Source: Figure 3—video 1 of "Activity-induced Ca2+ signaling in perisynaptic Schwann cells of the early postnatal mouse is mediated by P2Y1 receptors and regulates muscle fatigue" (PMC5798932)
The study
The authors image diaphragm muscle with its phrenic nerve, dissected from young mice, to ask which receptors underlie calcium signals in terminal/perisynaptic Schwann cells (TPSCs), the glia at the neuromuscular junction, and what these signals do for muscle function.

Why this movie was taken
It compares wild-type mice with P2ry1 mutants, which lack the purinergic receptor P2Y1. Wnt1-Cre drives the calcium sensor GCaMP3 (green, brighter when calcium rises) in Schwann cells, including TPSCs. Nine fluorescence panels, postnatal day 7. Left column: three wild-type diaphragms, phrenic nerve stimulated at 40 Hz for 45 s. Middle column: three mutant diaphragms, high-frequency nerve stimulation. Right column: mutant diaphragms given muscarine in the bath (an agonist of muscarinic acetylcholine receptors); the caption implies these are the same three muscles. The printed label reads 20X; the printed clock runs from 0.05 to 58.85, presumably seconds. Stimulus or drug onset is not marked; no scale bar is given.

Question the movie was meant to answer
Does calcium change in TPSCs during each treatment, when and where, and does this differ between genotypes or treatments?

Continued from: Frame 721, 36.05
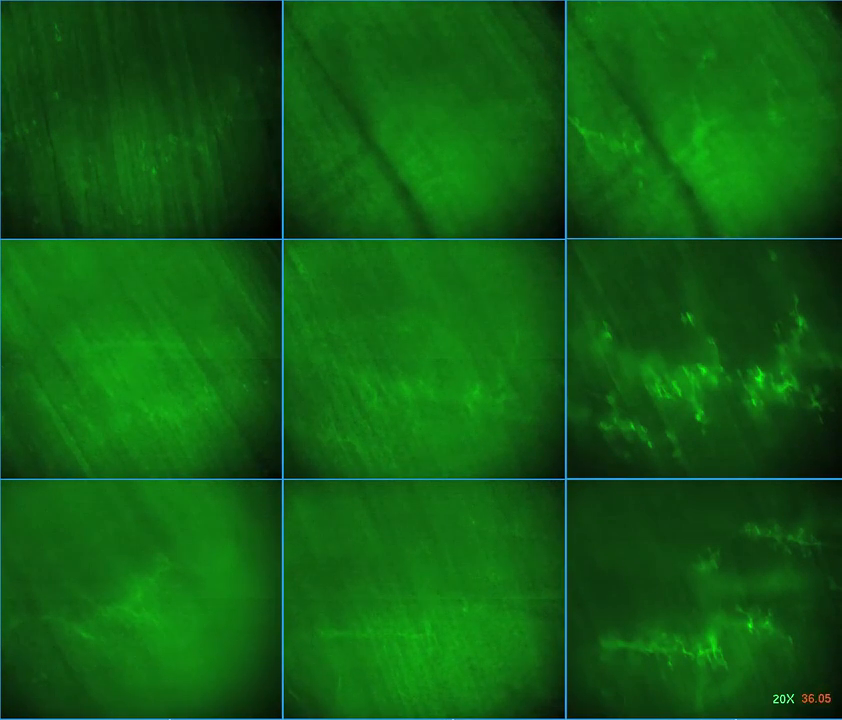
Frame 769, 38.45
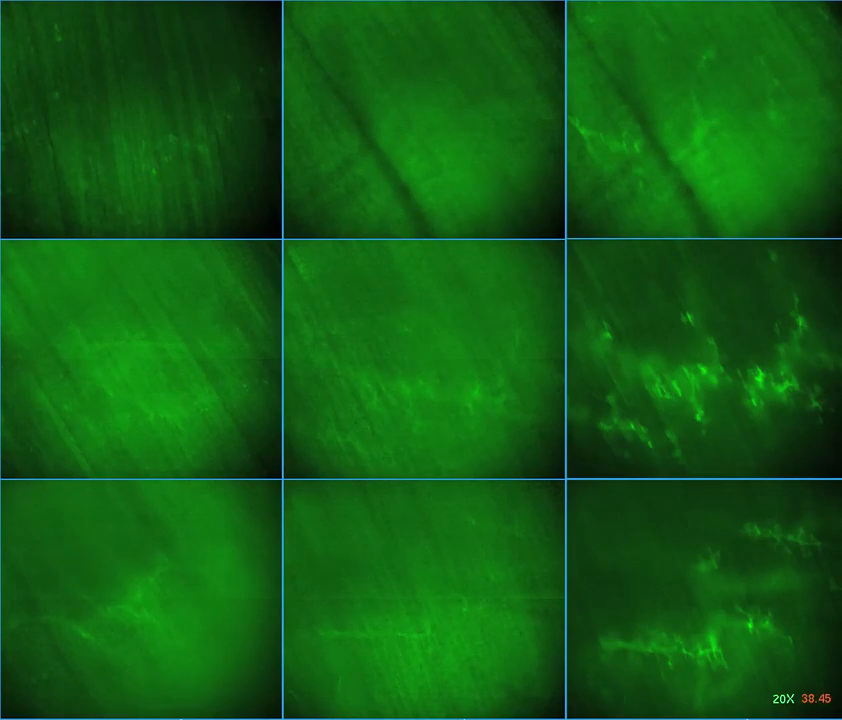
The TPSCs mostly stay in the states they had already reached, but the upper mutant's muscarine response has begun to decline. Its cells have lost about a tenth of their peak signal since 33.65, falling steadily while the cleft and fibres stay as sharp as before, so focus does not explain it. Receptor desensitization or store depletion could. In the middle and lower mutants, muscarine still holds calcium high in the same GCaMP3-bright clusters, now for about twenty seconds. Purified GCaMP3 loses its signal at rates of 1-5 per second once calcium falls (PMC4630588), so a plateau this long reflects calcium that is still raised rather than a slow sensor. It probably needs continuing receptor drive, perhaps with calcium entry replacing what pumps export.

In wild-type muscle, the upper panel's remaining cells fade a little more, while the lower and middle muscles are steady near their resting appearance. No second rise appears, so continuing nerve firing is not restarting the response.

The stimulated mutants still show no active band: the thread in the lower one only flickers, while the mottling in the middle muscle stays faint.

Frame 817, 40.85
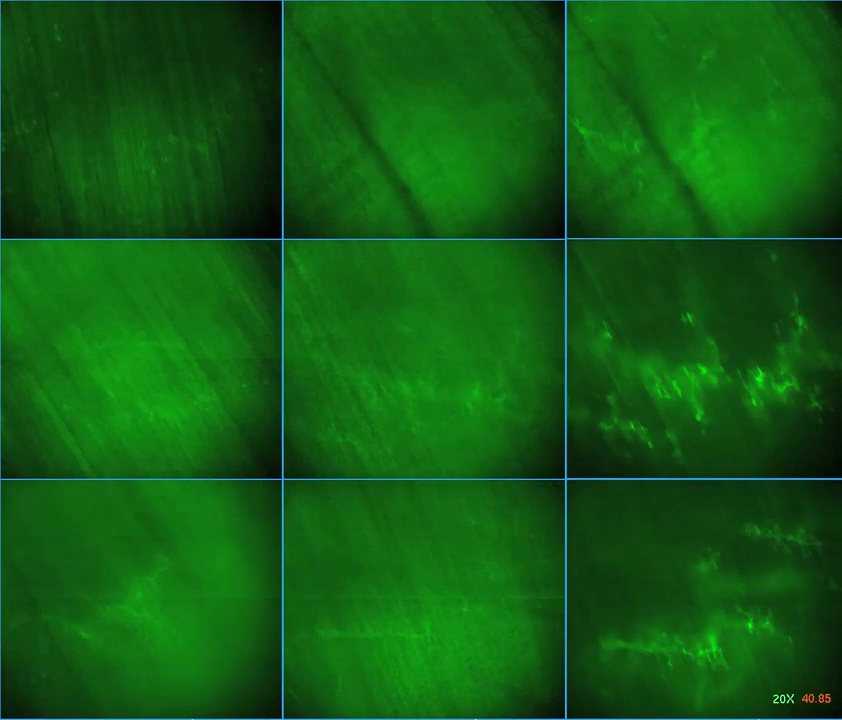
The TPSCs change slowly or not at all. In the upper mutant the muscarine signal keeps declining, to a little over four-fifths of its peak, and in the middle mutant it may just have started to ease, by a few percent. In the lower mutant the clusters stay fully bright, about 22 seconds into the response. With the drug presumably still present, receptor desensitization or partly emptied stores could lower calcium in the upper muscle, at a rate that differs between preparations.

In wild-type muscle, the distinct cells in the upper panel are slightly weaker, and the lower cluster and middle muscle stay faint without a second rise. A 45-s train that began at about 7.5 would end near 52.5, so the nerve should still be firing if the clock is in seconds. The low signal therefore reflects sustained adaptation rather than rest after stimulation.

The stimulated mutants still show no active band.

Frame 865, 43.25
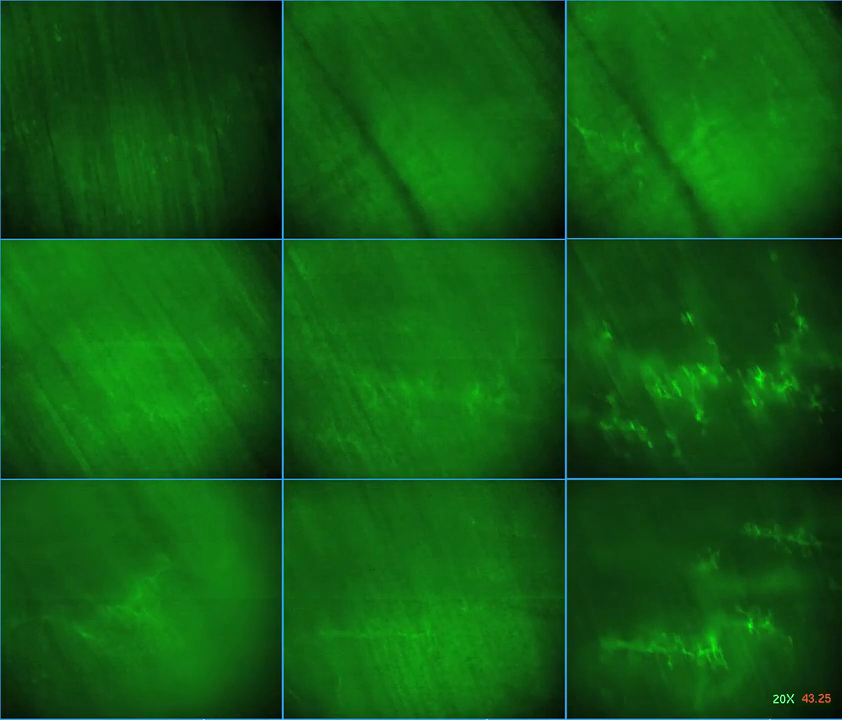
The TPSCs keep to their slow trends. In the lower mutant, muscarine still holds calcium high in the same GCaMP3-bright clusters, about 25 seconds into the response, so muscarinic signalling, and probably the calcium entry that refills stores, continues to offset removal by pumps. The middle mutant's clusters are only a few percent below their peak. The upper mutant's have fallen to about three-quarters, and the cells beside the cleft and those across it weaken together, as expected if receptor drive or store content is waning across the muscle.

In wild-type muscle, the upper panel's last cells are still fading, now at about a fifth of their peak, while the lower cluster is level and the middle muscle stays near baseline. Thin processes remain visible in the lower muscle, probably resting sensor signal, since they were there before stimulation.

The stimulated mutants still show no active band. The middle muscle's faint row stands out slightly better than it did early on, which fading fibre glow could produce without any calcium rise.

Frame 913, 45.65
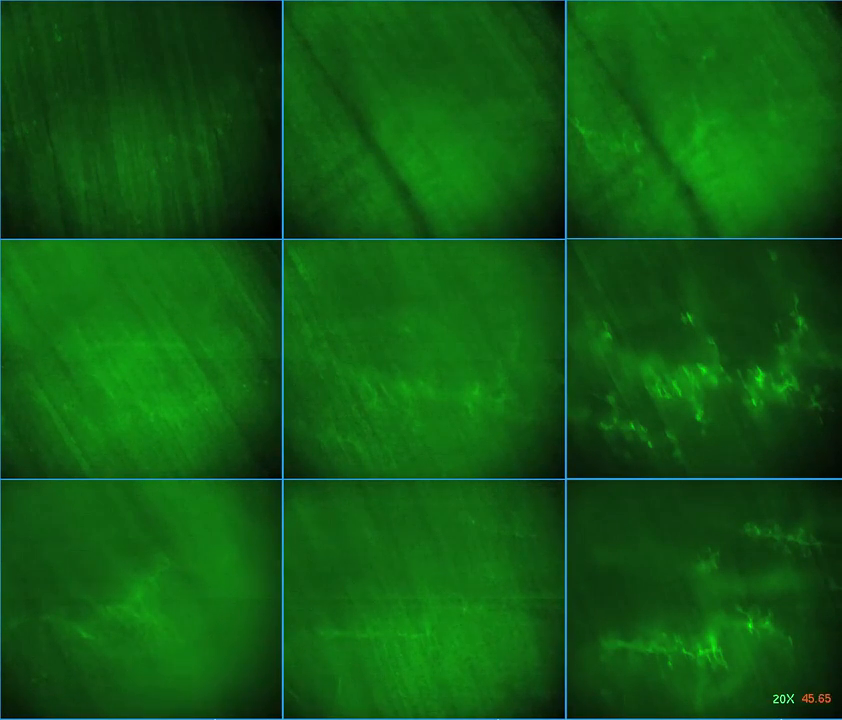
The TPSCs do not change phase over these 2.4 seconds. In the lower mutant, muscarine still keeps calcium at its full level in the same GCaMP3-bright clusters, now for about 27 seconds, and the middle mutant's stay close to theirs. The upper muscle's weaker cluster persists but continues to lose signal, now about 30% below its peak, so there the balance has tipped from calcium supply toward removal.

In wild-type muscle, the upper panel's last cells fade a little further, and the lower cluster and middle muscle stay near rest. A 45-s train from about 7.5 has several seconds left to run, so the wild-type response faded while the nerve was still being driven, if the clock is in seconds. This again favours adaptation of the purinergic signal over simple loss of stimulation.

The stimulated mutants still show no active band.

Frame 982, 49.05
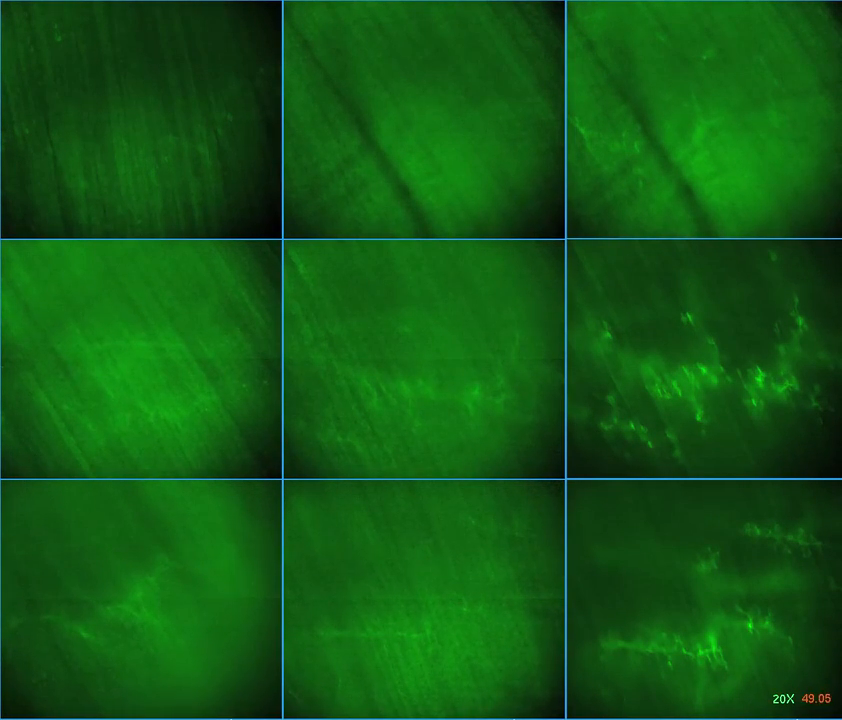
The TPSCs stay close to their previous states. In the lower mutant, muscarine still holds calcium high in the same GCaMP3-bright clusters, about 31 seconds into the response, and no cell drops out in the middle mutant either, although its clusters are slowly dimming. The upper mutant's cells are down to about 60% of their peak. The muscles therefore differ in how long receptor drive can balance removal, or in how much drug reaches their glia.

In wild-type muscle, the upper panel's last cells now barely stand out from the fibres, the tail of the same slow decline. The lower cluster and middle muscle are steady near rest. The train should still have a few seconds to run, so this low calcium is still a state of adaptation rather than of rest.

The stimulated mutants still show no active band. The middle muscle's mottling looks like a faint row of cell clusters, which fits resting TPSCs in view.

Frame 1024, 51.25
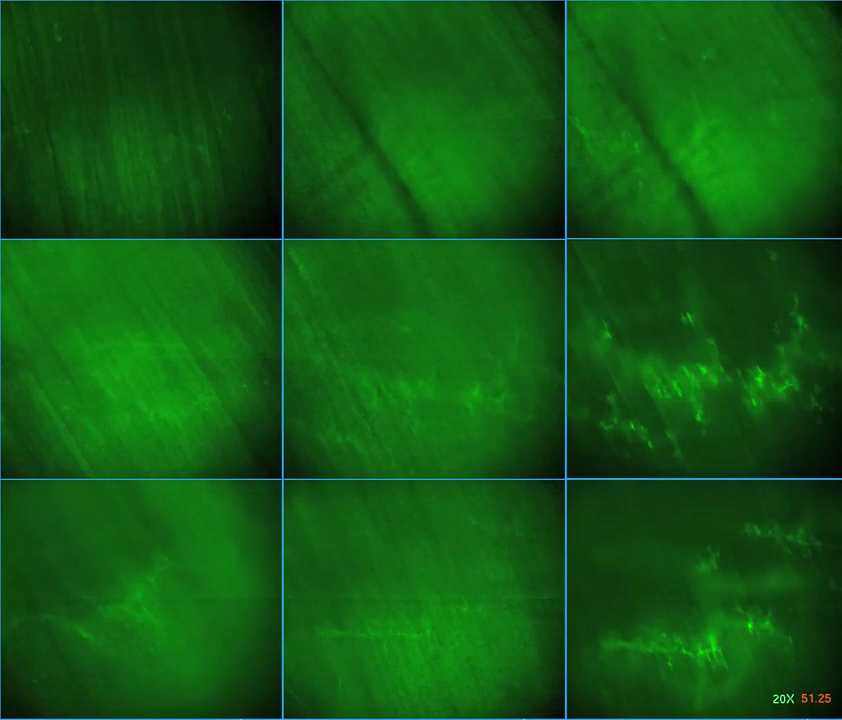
The TPSCs do not change phase over these 2.2 seconds. In the lower mutant, muscarine still holds calcium high in the same GCaMP3-bright clusters, about 33 seconds into the response, with their branched processes outlined; muscarinic drive, probably with calcium entry refilling the stores, still offsets removal. The middle mutant's clusters are bright but nearly a fifth below their peak, and the upper mutant's have fallen by almost half.

In wild-type muscle, the upper panel's last cells are faint specks, and the lower cluster and middle muscle are steady near rest. The train should be within a second or two of its end, and continued firing has produced no second calcium rise.

The stimulated mutants still show no active band. Their lower muscle, like the lower wild-type one, is still displaced from where it lay before the jerk at the start of the train, which suggests that both are still under tension and so that the mutant's nerve is still driving its fibres.

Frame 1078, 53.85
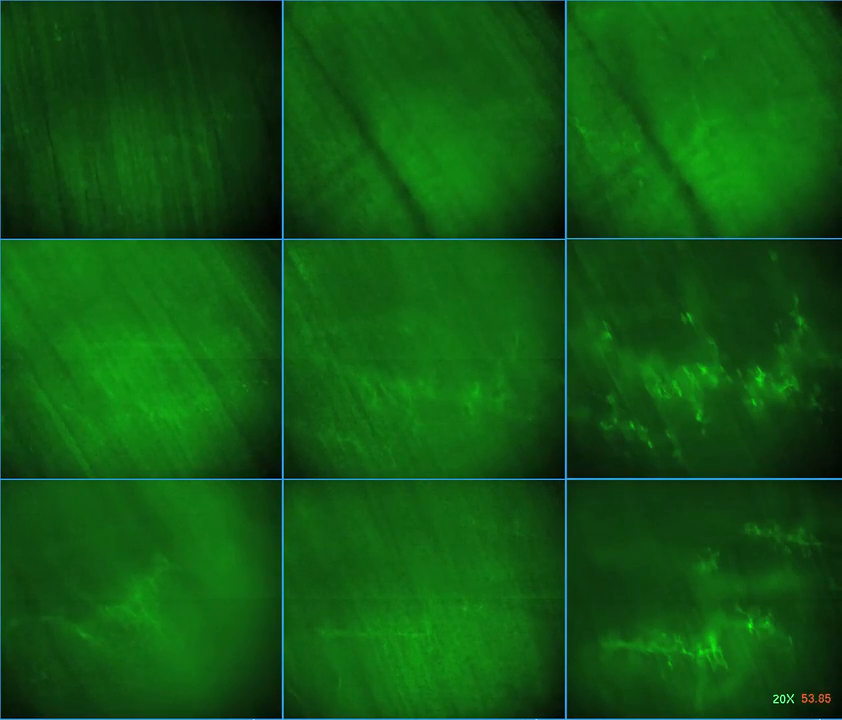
The nerve train probably ends at the close of this interval. From about 53.5 the lower wild-type muscle and the lower stimulated mutant begin to slip back toward their resting positions together, 46 seconds after both jerked, as expected when 45 s of stimulation stops and residual tension is released. Firing in the lower mutant therefore seems to have lasted as long as in wild type.

The glia hardly register the change. In wild-type muscle, the upper panel's specks, the lower cluster's thin processes and the middle muscle are near rest, with neither a rebound nor a sharp drop. Having already adapted, they have little signal left to lose. The stimulated mutants have passed through the whole train without an active band, so a delayed response to firing without P2Y1 is now unlikely.

In muscarine, the lower mutant still holds calcium high in the same GCaMP3-bright clusters, about 36 seconds into the response. The middle mutant's clusters keep dimming slowly, and the upper mutant's have lost about half of their peak signal.

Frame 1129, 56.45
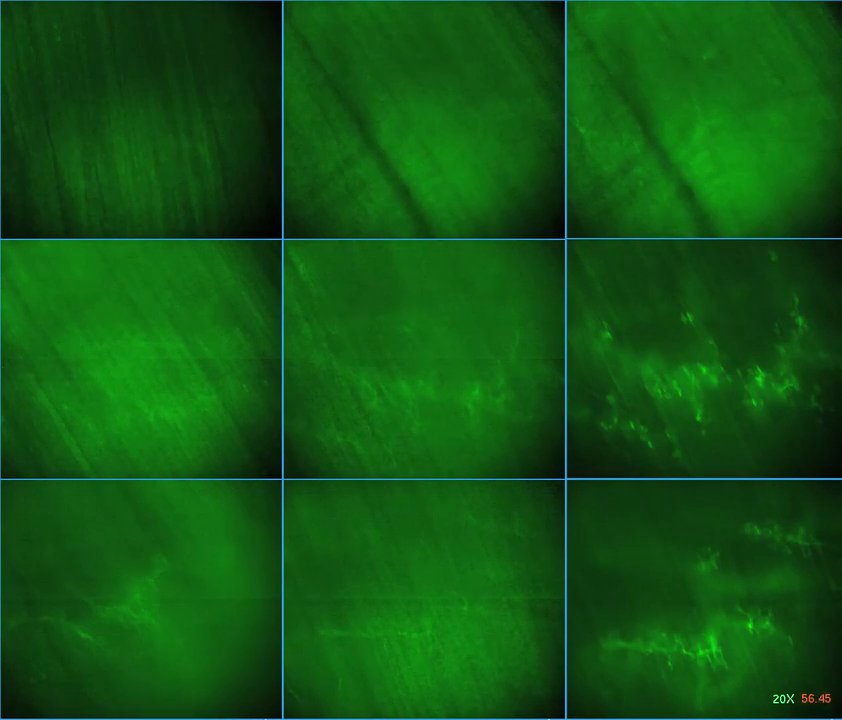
The muscles complete their return toward rest by about 54.5, so firing has probably stopped, yet no TPSC changes calcium abruptly. The wild-type glia show no off-response: the upper panel's specks have almost merged with the fibres, and the lower cluster's thin processes and the middle muscle stay near rest.

In the lower mutant, muscarine still holds calcium high in the same GCaMP3-bright clusters, now for about 38 seconds. The upper mutant's cells beside the cleft have fallen to less than half of their peak. The cleft and fibres around them keep nearly all of their sharpness, so this is mostly recovering calcium rather than lost focus. The middle mutant's clusters are about a quarter below theirs, though bleaching or a slight focus change may add to that.

The stimulated mutants have now passed through the whole train without an active band. Together with their muscarine responses in the same fields, and with contraction in at least one of them, this supports a need for P2Y1 in the strong nerve-evoked signal.

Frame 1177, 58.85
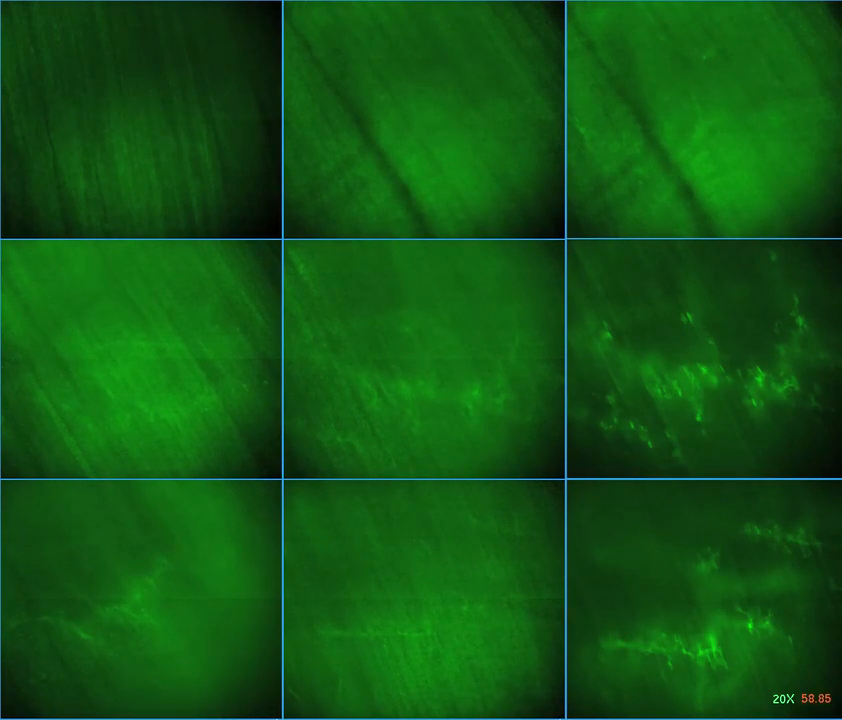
The movie ends with the muscarine response still present but fading in two of the three mutants. The lower mutant keeps nearly all of its calcium signal about 40 seconds after onset, the middle one about two-thirds, and the upper one only about 40%, with its cells beside the cleft now faint. Recovery is thus partial, and its pace differs between muscles, probably through differences in drug access, receptor desensitization or store refilling.

The train is over, if the clock is in seconds. The wild-type glia remain at or near rest with no off-response, and the stimulated mutants remain without an active band.

Overall, nerve-evoked calcium in wild-type TPSCs is transient, is not seen without P2Y1 at comparable strength, and can be bypassed by muscarine. This fits ATP-derived ADP acting through P2Y1 as the main nerve-to-glia signal, with released acetylcholine too little or too brief to replace it. Residual contraction shows that at least the lower mutant's nerve fired, but the movie does not show muscarine in wild-type muscle.

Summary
TPSCs cap the motor nerve terminal and sense its activity. Firing terminals release ATP and acetylcholine; from other work, ADP formed from that ATP activates P2Y1, which triggers IP3-mediated store release.

All TPSCs were quiet at first. At about 7.5 the lower wild-type and lower stimulated mutant muscles jerked, and at 53.5 both began to slip back, which brackets the 45-s train. Wild-type cells lit up from about 8.2 (upper), 8.7 (middle) and mostly 9.4-10.2 (lower) and peaked near 11-13. Typical cells lost half their signal by about 16 (middle), 19 (lower) and 26 (upper), all during the train.

Stimulated mutants formed no comparable band. Muscarine was probably added at 15.4-17; mutant cells lit up from about 17.7, and the upper muscle had a clear cluster by 21.65. Signals built until 26-34. By 58.85 the lower mutant had kept nearly all of its peak, the middle about two-thirds and the upper about 40%.

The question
Largely answered. Wild-type TPSCs raise calcium 0.6-2.7 seconds after the train starts, then adapt during firing. Stimulated P2ry1 mutants show no comparable rise over the whole train, although residual contraction shows that at least the lower one's nerve was driving its muscle. Muscarine raises calcium in all three mutants, in the same fields, so sensor and stores work. The large nerve-evoked signal therefore appears to need P2Y1.

Firing is less certain in the upper and middle mutants, where the evidence is a faint twitch (middle only) and a faster dimming of fibre glow. Other recordings of this study show mutant muscle contracting strongly to the same train. Wild-type muscarine responses are not shown, and because genotype and stimulus both differ, the longer muscarine signal cannot be assigned to either.

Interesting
1. Wild-type TPSCs adapt during the train, fastest in the middle muscle, where the surrounding tissue hardly dims, so bleaching cannot explain it. P2Y1 desensitization, falling ATP release or store depletion could. I am confident of the adaptation, not of its cause. Repeating trains after varied rests and applying ADP directly would separate them.

2. The diffuse glow of stimulated muscles dims mainly after the train begins, by up to half in the upper wild-type muscle, while muscarine-treated muscles barely dim. In another recording of this study a 30-s train dims it more than a brief one. Working fibres may lose metabolic (flavoprotein) autofluorescence; I am moderately confident that activity rather than bleaching is responsible. Imaging muscle without GCaMP3, with and without stimulation, would test this.

3. The muscarine response spreads late. Between 21.65 and 31.25 all three mutants gain processes, strands and diffuse patches around the first cells. These are probably deeper TPSCs and Schwann cells along nerve branches, which in another recording respond to bath ATP. I am sure of the spread, less of the cell identity; confocal imaging with axon and endplate labels would test it.

4. The faint row in the stimulated middle mutant gains about a quarter in contrast between about 9.5 and 45, tiny beside the wild-type response. Fading fibre glow may simply reveal resting TPSCs, but a small, slow P2Y1-independent response is possible. My confidence in a real rise is low. Unstimulated mutants, muscarinic blockers and ratiometric imaging would distinguish these.

